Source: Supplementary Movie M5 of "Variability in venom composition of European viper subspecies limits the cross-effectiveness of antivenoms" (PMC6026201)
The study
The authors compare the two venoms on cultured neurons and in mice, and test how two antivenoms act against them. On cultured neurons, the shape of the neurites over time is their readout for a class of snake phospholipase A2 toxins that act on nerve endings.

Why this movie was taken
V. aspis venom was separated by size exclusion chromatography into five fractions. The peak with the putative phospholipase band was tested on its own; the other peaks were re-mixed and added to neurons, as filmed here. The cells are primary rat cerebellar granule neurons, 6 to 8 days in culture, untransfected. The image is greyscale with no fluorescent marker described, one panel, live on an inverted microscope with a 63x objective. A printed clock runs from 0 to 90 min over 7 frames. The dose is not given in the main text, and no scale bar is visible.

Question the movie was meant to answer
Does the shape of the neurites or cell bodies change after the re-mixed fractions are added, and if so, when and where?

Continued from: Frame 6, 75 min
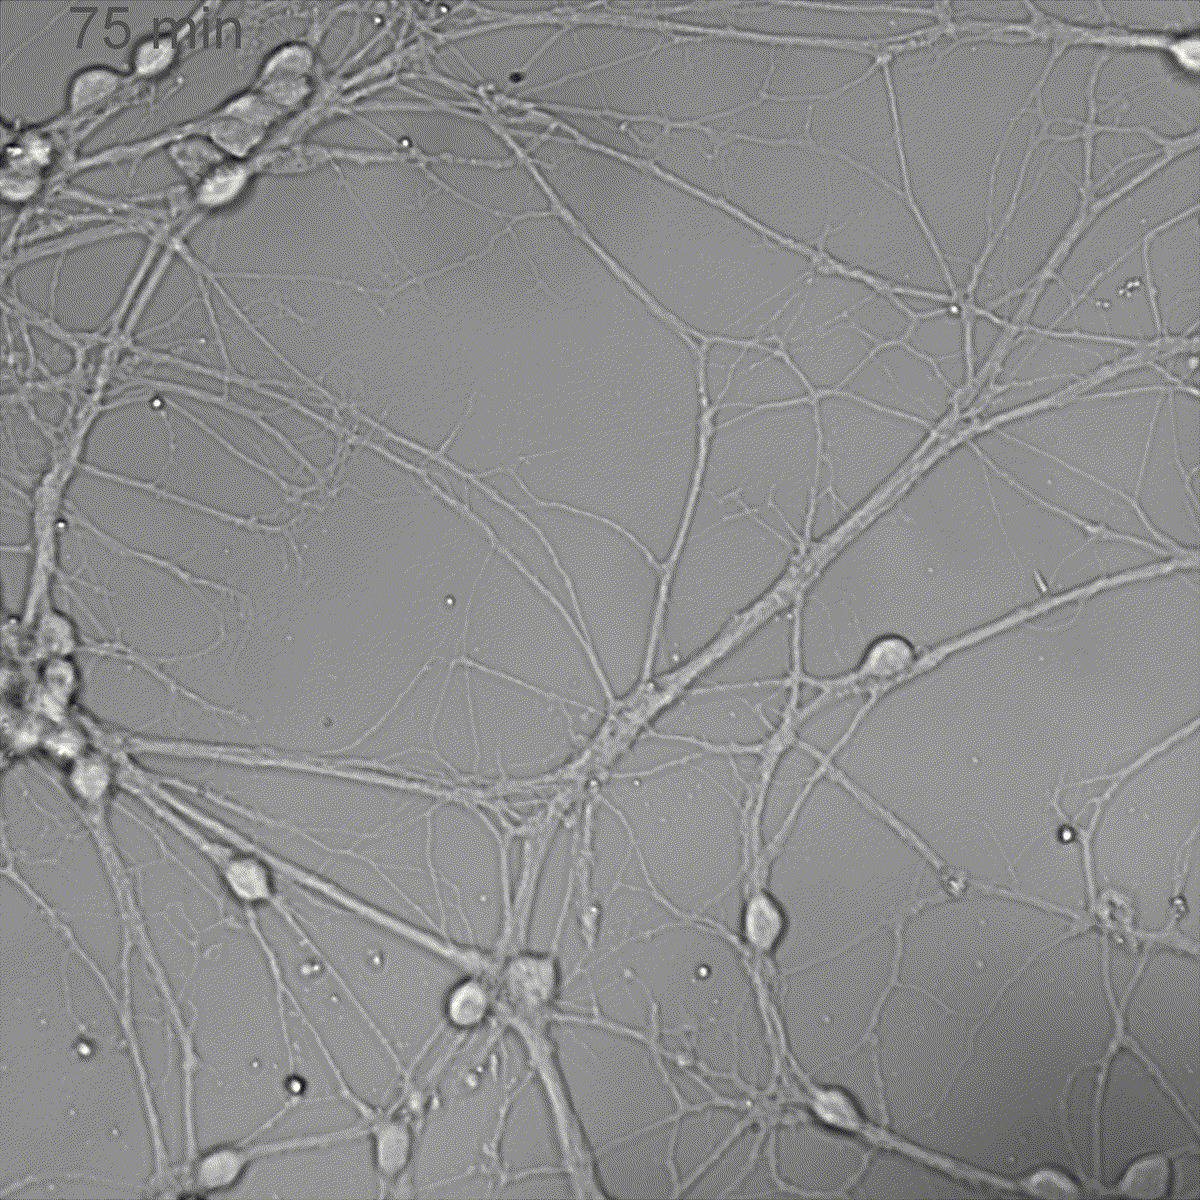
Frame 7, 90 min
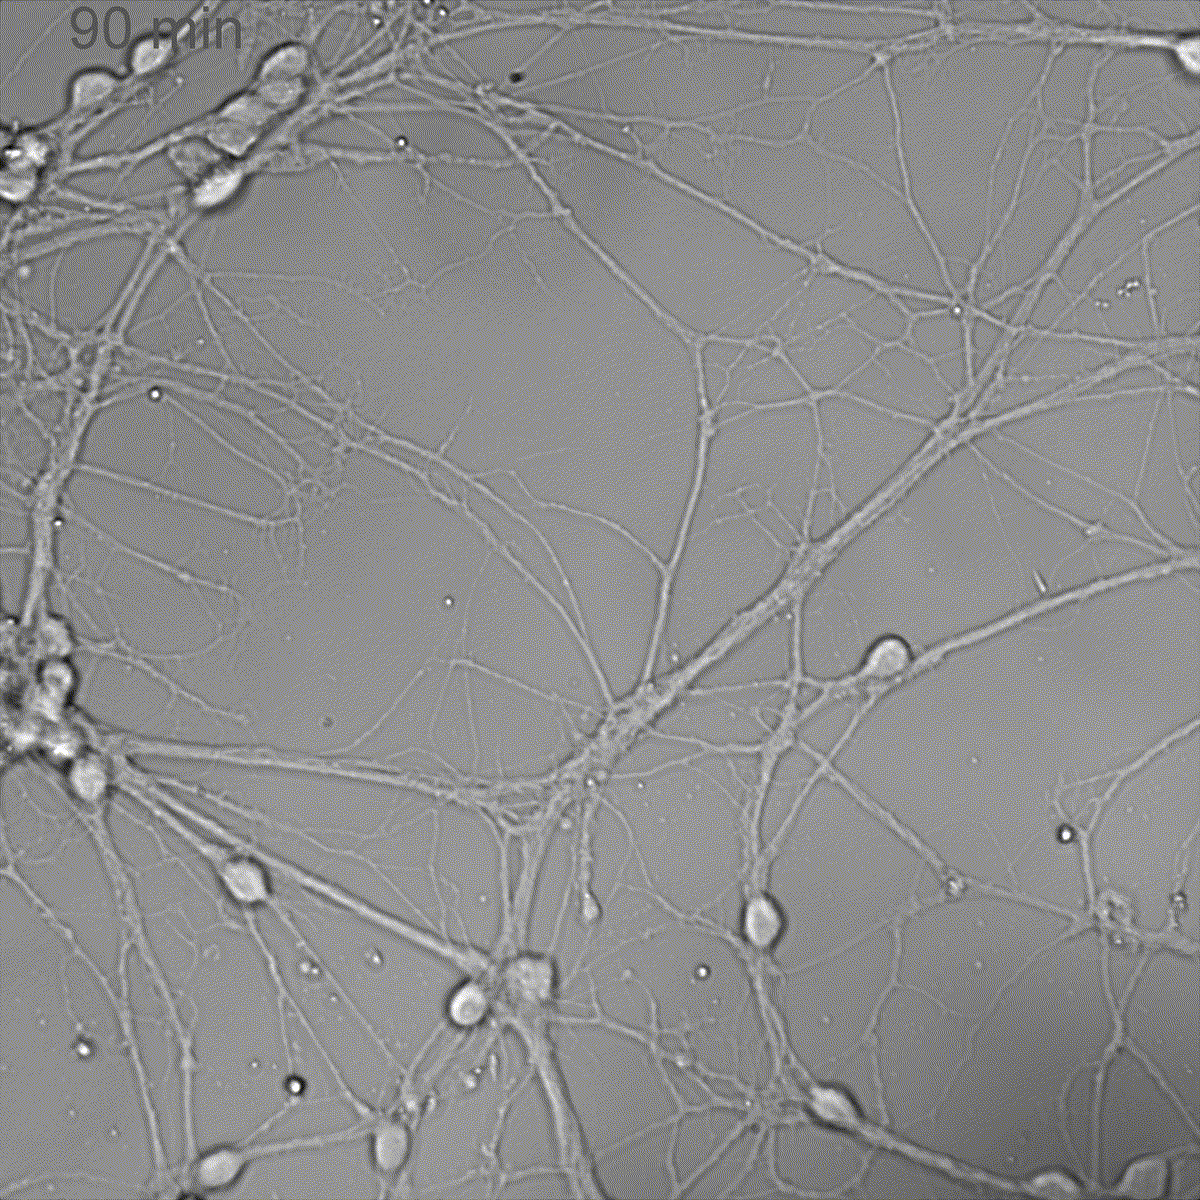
The neurons reach 90 minutes with slender, attached neurites but clearly smaller cell bodies. The seven separate somata followed have lost 25 to 42% of their outlined area since the start, steadily rather than in one step, and they are brighter and more sharply rimmed. The fascicles stay continuous and the descending processes beside the left-hand cluster remain slender, so the re-mixed fractions have caused no network-wide bulging or retraction in this field. The study's companion movies, including one of the krait toxin beta-bungarotoxin, show a similar rate of soma contraction alongside abundant neurite beading. The contraction is therefore not tied to beading and may come from the recording conditions, such as medium becoming concentrated.

The process below the central junction has now pulled its tip back by about half a soma diameter and ends in a compact bulb. This is probably retraction of one poorly attached process, and it has no counterparts elsewhere. Fine terminal branches above the left-hand cluster have regrouped, probably through actin-driven remodelling. The fascicle junction above them has been drawn toward the left edge while the rest of the network hardly moved, so local tension probably contributes.

The lack of beading fits that activity lying in the omitted peak, and the companion movie of that peak does show beading, though the doses are not known to match. Silent effects on transmitter release remain possible.

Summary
Cerebellar granule neurons keep their shape through ion pumps, cytoskeleton, membrane tension and adhesion. In other work, snake presynaptic phospholipases A2 upset this balance at nerve endings, and neurites bulge. Here the venom fractions without the putative phospholipase peak were added instead. At 0 min the neurons already form a mature network of taut fascicles and fine branches, with some probable dead remnants, a few of which are gone by 15 min. From then on two compartments behave differently. The neurites stay slender and attached to 90 min, with no spread of beads. The cell bodies contract steadily: seven separate somata have median outlines of about 92, 87, 80, 76, 72 and 68% of the starting area at successive 15 min steps, and become brighter with darker rims. Late and locally, one process below the central junction gathers its end by 75 min and retracts to a bulb by 90 min, while fine tips and a fascicle junction above the left-hand cluster shift.

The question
The re-mixed fractions cause no network-wide bulging or retraction of neurites over 90 min, but the cell bodies do change: they shrink in outline throughout the field, detectably by 30 min and in every soma followed by 45 min. In the companion movies of whole V. aspis venom and of the phospholipase fraction, round puncta on and around the neurites roughly double within an hour; here they do not increase. This supports the beading activity lying in the omitted peak, although the doses are not known to match. Soma contraction does not separate the conditions, because it proceeds at a similar rate in those movies and with beta-bungarotoxin. Without untreated neurons, the movie cannot say whether venom or the recording conditions cause it, and it has no functional readout.

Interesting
First, soma contraction without neurite beading. Loose refractile beads keep their size, so focus is an unlikely cause, and I am confident of the change. Medium becoming hyperosmotic by evaporation is one guess: HL-60 cells in hyperosmotic medium shrink to about two thirds of their volume yet stay viable [PMC6973338]. Rounding up, or the volume loss that comes early in apoptosis [PMC7644884], are alternatives. Vehicle-treated neurons, measured osmolarity, three-dimensional volume imaging and a death marker would separate them.

Second, the process hanging below the central junction has a flat, irregular end until 60 min, thickens by 75 min and retracts about half a soma diameter by 90 min. It may have lost adhesion, perhaps through residual protease, or be a remnant contracting. I am moderately sure of the movement and unsure of the cause; membrane-labelled neurons with protease inhibitors would test it.

Third, the fascicle junction above the left-hand cluster is drawn sideways between 75 and 90 min, by about a seventh of a soma diameter, while most of the network stays within a few hundredths. Shrinking cell bodies may be pulling on the fascicles that join them, or fascicles may be zipping together. Confidence in the cause is low; finer time steps and an actomyosin inhibitor would help.

